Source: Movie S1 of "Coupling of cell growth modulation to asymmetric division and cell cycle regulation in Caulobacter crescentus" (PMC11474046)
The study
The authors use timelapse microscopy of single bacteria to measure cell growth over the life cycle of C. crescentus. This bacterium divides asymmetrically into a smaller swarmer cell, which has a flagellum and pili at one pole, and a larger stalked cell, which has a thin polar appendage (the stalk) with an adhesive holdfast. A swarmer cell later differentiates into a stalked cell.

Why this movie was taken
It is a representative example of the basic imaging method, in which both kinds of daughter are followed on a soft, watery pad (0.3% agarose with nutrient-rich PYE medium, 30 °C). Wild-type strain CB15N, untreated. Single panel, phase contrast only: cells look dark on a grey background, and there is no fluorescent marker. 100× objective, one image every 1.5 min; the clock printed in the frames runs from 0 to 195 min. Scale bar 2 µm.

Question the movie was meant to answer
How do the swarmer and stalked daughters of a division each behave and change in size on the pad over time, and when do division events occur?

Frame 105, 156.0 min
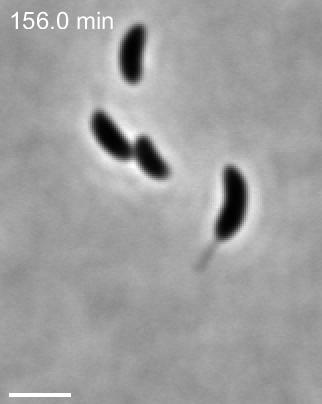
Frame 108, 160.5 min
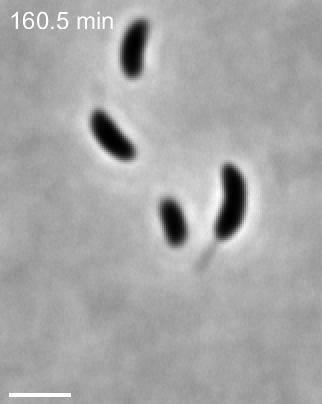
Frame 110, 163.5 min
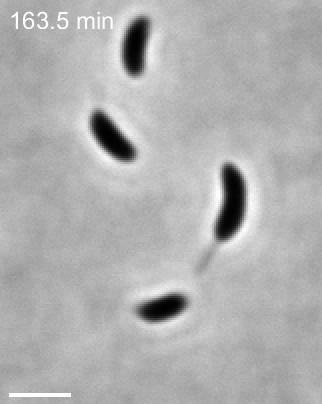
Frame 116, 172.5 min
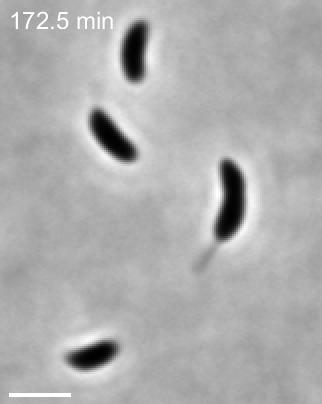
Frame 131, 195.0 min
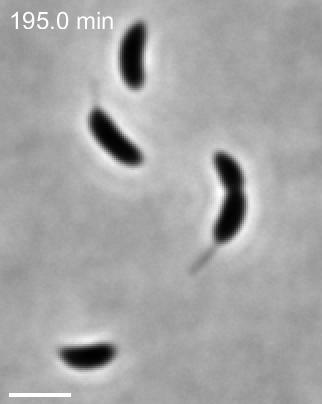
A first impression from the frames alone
Newborn swarmer hardly enlarges for about 20 min while its sister grows. Frames: the swarmer's outline grows only about 3% from 163.5 to 183 min, against 7-12% in the other cells, then begins to enlarge. Its retained sister elongates visibly from its free pole by 195 min. Same genome, pad and time argue against a general nutrient or heating effect. Inference: a swarmer-specific growth lag in G1, perhaps because resources or alarmone levels differ between sisters. This cell also tilts and rolls, which could hide growth, and it occupies a different patch of pad.

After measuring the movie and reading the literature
Newborn swarmer's growth pause: known, here partly optical
A newly released swimming daughter bacterium looks almost the same size for about 20 minutes while its attached sister enlarges; the source paper already reports an early growth slowdown of this kind, and in this one cell part of the standstill probably comes from the cell moving and rolling.

Caulobacter divides into a stalked daughter, which begins copying its DNA at about the time of separation, and a swimming swarmer, which first waits in G1. The reader noticed that the last swarmer of Movie S1 scarcely enlarges for about 20 min while its sister grows.

What could not be tested comes first. The movie has no replication marker, so G1 is inferred, and no 3D volume. Nor is the plateau usual in these movies: it is clear in 2 of 7 swarmers, both moving at the time.

The outlines agree with the reader. Between 163.5 and 183 min the swarmer gains 3.4-4.7%, its sister 10.7-11.3%, at three thresholds. That is about 10 against 31-35 %/h, with two other cells at 28-33. From 177 min the swarmer grows at roughly its sister's rate. A field-wide focus or display change is ruled out.

The standstill is less solid than it looks. The swarmer lands at a third site at frame 113 and shifts between two postures until about frame 120; its outline steps by about 4% at these moves. Size offsets for each site raise the rate to 16-29 %/h, and posture to 19-42. Models with offsets fit better at all thresholds, but the same offsets change non-jumping cells by up to 8.8 %/h, so at one threshold the correction is no larger than in the controls. Part of the lag is probably optical; how much is open.

Other swarmers vary. In this movie the first shows no such lag and the second none in the 9 min that can be measured. In Movie S2 one has a plateau disturbed by a neighbour, one is mildly slow, one is not slow. The Movie S3 swarmer shows two MipZ spots by 33 min, so it had left G1 before most of the measured window and cannot decide.

The source paper makes the phenomenon its central result. Swarmer growth slows in the first third of the cycle and recovers, with wide single-cell spread. It is linked to G1, occurs also in stalked daughters with a G1, persists on 1% agarose, and is deepened but not caused by SpoT. So the reader's G1 idea has published support, "swarmer-specific" is too strong, and alarmone is a modifier.

My judgement: most likely the known slowdown, enlarged by movement in this one cell (about 60%), with a purely optical effect the main rival (about 35%). No new explanation is needed.

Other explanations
1. Entirely apparent-size artefact (site, roll, tilt, halo); about 35%. For: steps coincide with moves, offset models preferred at 3 of 3 thresholds, outline jump of about 10% in 3 min in Movie S2. Swarmer-to-sister area ratio was about 0.74 at frame 88 and about 0.73 at frames 123-131, but it ranged 0.68-0.79 while attached and the early values use a different segmentation, so this is weak. Against: edge sharpness about constant over frames 109-131; residual lag at 0.6; the correction there is no larger than in control cells. 
2. Full lag of the stated depth, no artefact; about 4%. For: present at all thresholds uncorrected. Against: steps and model comparison. 
3. Local pad patch; about 1%. Against: it reaches about its sister's rate on the same patch; paper sees the effect on 1% agarose (Fig. S4B,C). 
4. Display rescaling or field-wide focus drift; under 1%. Grey level varies but frames were normalised and three other cells grow steadily.
5. (p)ppGpp as sole cause: the paper finds that loss of SpoT weakens but does not abolish the slowdown. Not tested here.

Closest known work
PMC11474046 (source; opened) is nearest: same strain, pad, method and phenomenon in 158 swarmers and 164 stalked cells (average rates; 90 and 111 tracked whole cycles), with a replication marker and spoT deletion. It differs in being population-level and in linking the slowdown to G1, not to swarmer identity. Left as new here: nothing biological, only a caution that outline jumps at landing can deepen a single swarmer's lag. PMC11134071 (opened, passages read): compartments of undivided stalked mothers grow at different rates, the larger slower; no free swarmers. PMC4894450 (search abstract only, not opened): growth and shape over many generations; newborn swarmers not mentioned in the abstract.

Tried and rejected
Length, width and volume from the skeleton: too noisy for a 20-min window (errors often 6-19 %/h). First S2 tracks swapped identities and were discarded, then redone from fixed positions. One script returned no output. Watershed areas before separation are disturbed by a neighbour around frames 94-106. Control offsets on three non-jumping cells changed rates by up to 8.8 %/h and were favoured by AICc in 3 of 9 control cases, twice by only about 1 unit, so the correction is informative but not decisive; posture classes were set after seeing the track. Global drift rejected: other cells in the same frames grow steadily. Not runnable: 3D volume, a G1 marker in this movie, motor or spoT mutants.

